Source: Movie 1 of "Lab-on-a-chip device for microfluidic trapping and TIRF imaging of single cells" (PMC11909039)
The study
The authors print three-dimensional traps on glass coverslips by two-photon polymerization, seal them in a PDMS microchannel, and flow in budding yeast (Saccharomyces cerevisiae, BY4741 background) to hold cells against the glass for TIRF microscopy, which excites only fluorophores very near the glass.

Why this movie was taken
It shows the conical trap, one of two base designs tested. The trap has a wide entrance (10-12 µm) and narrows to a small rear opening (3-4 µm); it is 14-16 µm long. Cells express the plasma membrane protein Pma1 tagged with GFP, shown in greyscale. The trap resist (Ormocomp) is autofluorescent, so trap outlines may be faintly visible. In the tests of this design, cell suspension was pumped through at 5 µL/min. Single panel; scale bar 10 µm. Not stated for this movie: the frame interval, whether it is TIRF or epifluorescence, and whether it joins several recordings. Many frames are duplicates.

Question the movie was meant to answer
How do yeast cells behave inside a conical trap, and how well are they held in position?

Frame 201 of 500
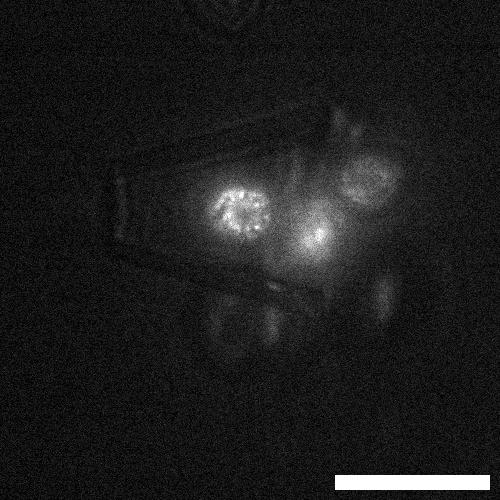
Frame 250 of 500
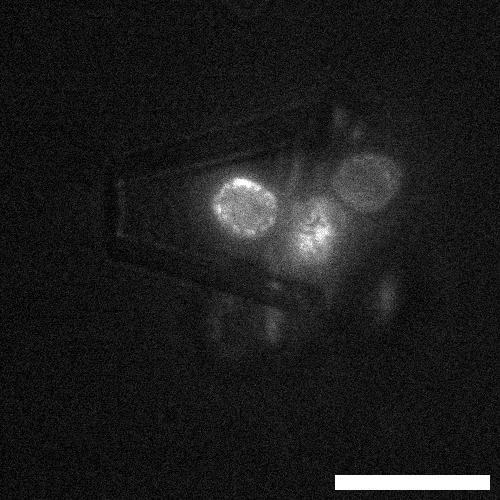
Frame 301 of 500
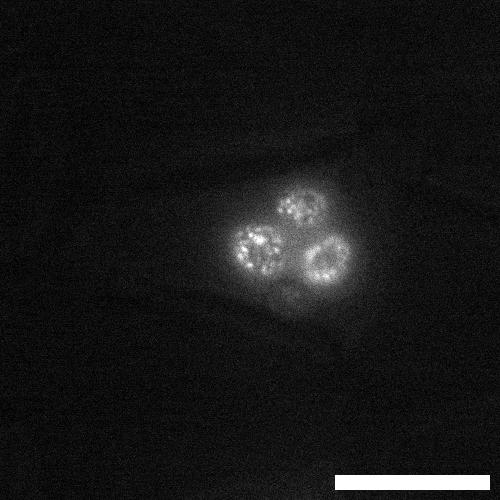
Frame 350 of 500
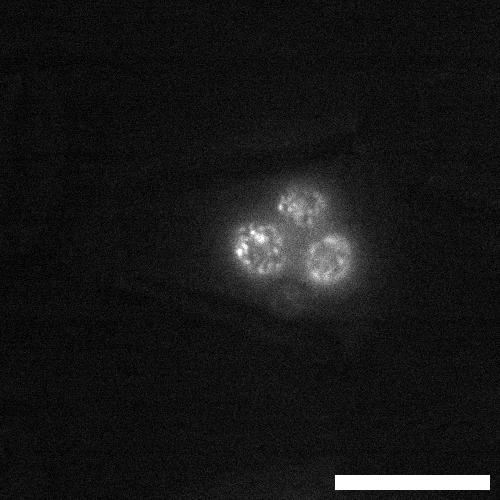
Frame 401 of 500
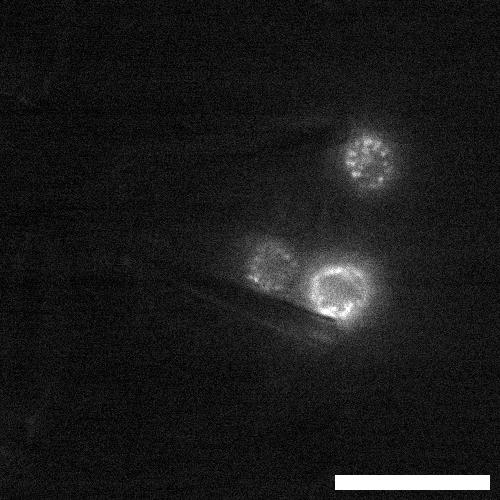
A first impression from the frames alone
A clustered cell turns over repeatedly, about every 15 frames, while its two neighbours stay nearly still. Seen: the Pma1-GFP cap of this cell changes between a dim-centred ring and a more filled, speckled disc, for example at 301, 321, 334 and 347. The same ordered sequence of poses returns about every 15 frames, and the centre circles within about 0.4 µm. The neighbours keep their dots. Known: Pma1 spreads slowly in the membrane and yeast cannot swim. Inference: the cell is a passive roller driven by steady shear or a small vortex at the trap mouth, with the other cells acting as a bearing. The trap confines it without fixing its orientation, so a TIRF series would mix different membrane areas and could look like protein dynamics. Confidence is high for the repetition, moderate for one-way rolling and low for the cause.

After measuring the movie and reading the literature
Trapped yeast cell keeps rolling one way
In one clip of a cone-shaped trap, the yeast cell nearest the entrance turned over and over in one direction, about once every 15 frames, while the two cells beside it barely moved; flowing liquid probably rolls it, but that was not tested.

No flow change, tracer bead or timestamp is available for these clips, so what follows shows a motion, not its cause.

Yeast cannot swim, so a cell that turns steadily in a trap reveals outside forces. In the fourth recording, one cell of three was said to turn over about every 15 frames while its neighbours stay almost still. The pixels support this. The 50 frames contain no loops. The cell's speckle pattern returns at lags 15 and 30 (0.56, 0.58), above every one of 2000 frame shuffles and 1000 surrogates with the same memory but no period. Block shuffling, a harsher null that partly keeps the period, is passed only at the 95% level. Neither neighbour repeats its pattern, though both carry weak 15-frame components that may be light spill or contact.

The turning is one-way. With the axis fitted on half the frames and tested on the rest, forward rotation beats reverse in 21 of 24 and 24 of 24 pairs; four other cells tested show no direction. The method separates simulated one-way turning from rocking. The angle, 18-24° per frame, agrees with one turn in 15 frames but depends on assumed radius.

Across the movie, 2 of 13 measured cells turn periodically, in 2 of 5 recordings. The second has a period near 9.8 frames and spins mainly in-plane. Other cells near the entrance do not turn, so position alone is not the reason. None of five wedged-trap clips shows recurrence, but those smooth rings make a weaker test.

The likely driver is residual flow. The first cell's glass-facing side moves against the expected flow, as a ball rolled over a floor would, but flow direction comes from the design, not from this clip. The second cell does not fit floor rolling. The nominal pump rate would also turn a free cell thousands of times faster, so shelter, friction or slower flow is needed. A bearing role for neighbours and a vortex are untested.

The paper already says cells in conical traps rotate, blames residual flow and notes harm to TIRF images. It plots only lateral speed, and shows these two clusters as stills. The nearest other work has trapped yeast turning in flow until the bud faces downstream. What is left is the period, direction and contrast with neighbours, in two cells.

The practical point is modest: a cell whose centre moves a third of a micrometre can keep presenting new membrane, which lateral tracking misses.

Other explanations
1. Looped or spliced frames: excluded within the clip; no duplicates and the neighbours do not repeat.

2. Stage, focus or light oscillation: <3%. Neighbour position components are 0.01-0.02 µm, against about 0.11 µm for the mover, and two recordings have different periods. The neighbours' weak 15-frame intensity component is the one measurement in its favour.

3. Rocking, for example by pump pulsation: <5%. Held-out forward beats reverse clearly, and simulated rocking gives 0.32 against 0.26. Mirror correlation is 0.12 and 0.14 for the turners, 0.67 for recording 1, which reverses.

4. Aliasing of faster turning: about 5%. A simulated faster turn (144° per frame) gives forward 0.04, not 0.46-0.56. Exact extra whole turns between frames cannot be excluded without timestamps.

5. Protein movement in the membrane: <2%. The pattern shifts as a whole and returns; Pma1 is known to be nearly immobile.

6. Brownian rotation: <2%; no fixed sense or period.

7. Optical torque: about 2%; no support (inference).

8. Local vortex or side-wall shear instead of floor shear: open, about as likely as floor shear, and likelier for the second cell.

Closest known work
Nearest: PMC8973578 (opened): budding yeast in bowl-shaped traps turn under hydrodynamic force until the bud points downstream. Same: passive flow-driven turning of trapped yeast. Different: it ends at a preferred orientation. What is left as new: sustained one-way turning with a measured period in 2 cells, beside still neighbours.

PMC11909039 (opened, source): same movie; rotation named and ascribed to flow; no period or direction.

PMC5017491 (opened): devices that deliberately rotate flowing cells by hydrodynamic forces; reviews microvortex rotation of single cells. Same physics, different purpose.

PMC10968096 (abstract only): yeast rotated in electro-osmotic vortices; externally driven.

PMC4375559 (opened in passages): flow trapping of fission yeast for super-resolution; aims at minimal movement.

PMC9803713 (opened by word search): clogging in tapered channels; no match for rotation words.

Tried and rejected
Centre-to-ring brightness barely follows the cycle (a 15-frame fit explains 13%), so the ring/disc alternation named by the first reader is not the cycle; the speckle pattern is. Pure in-plane spin fails for the first cell (0.15-0.22, below zero rotation 0.27), and at the largest assumed radius even the 24° rolling model does not beat zero rotation, so angle and axis are radius-dependent. The second turner's fit is weaker: held-out forward 0.26-0.31, zero 0.17-0.18, and its recurrence only just passes block shuffling (0.66 against 95% 0.61, maximum 0.80). Forward-beats-reverse counts alone are not enough: an aliased simulation also gave 47 of 49, but with forward only 0.04. Other cells of recordings 1 and 3 move or rock without a period above surrogates. R5 left, lag 30 = 0.20, is probably light from its bright neighbour. The first simulation run failed on a coding error and was repeated. Wedged clips show slow decorrelation, no peak; both turners were recovered at the same halved frame rate, but those cells are imaged as smooth rings, so turning could be missed.

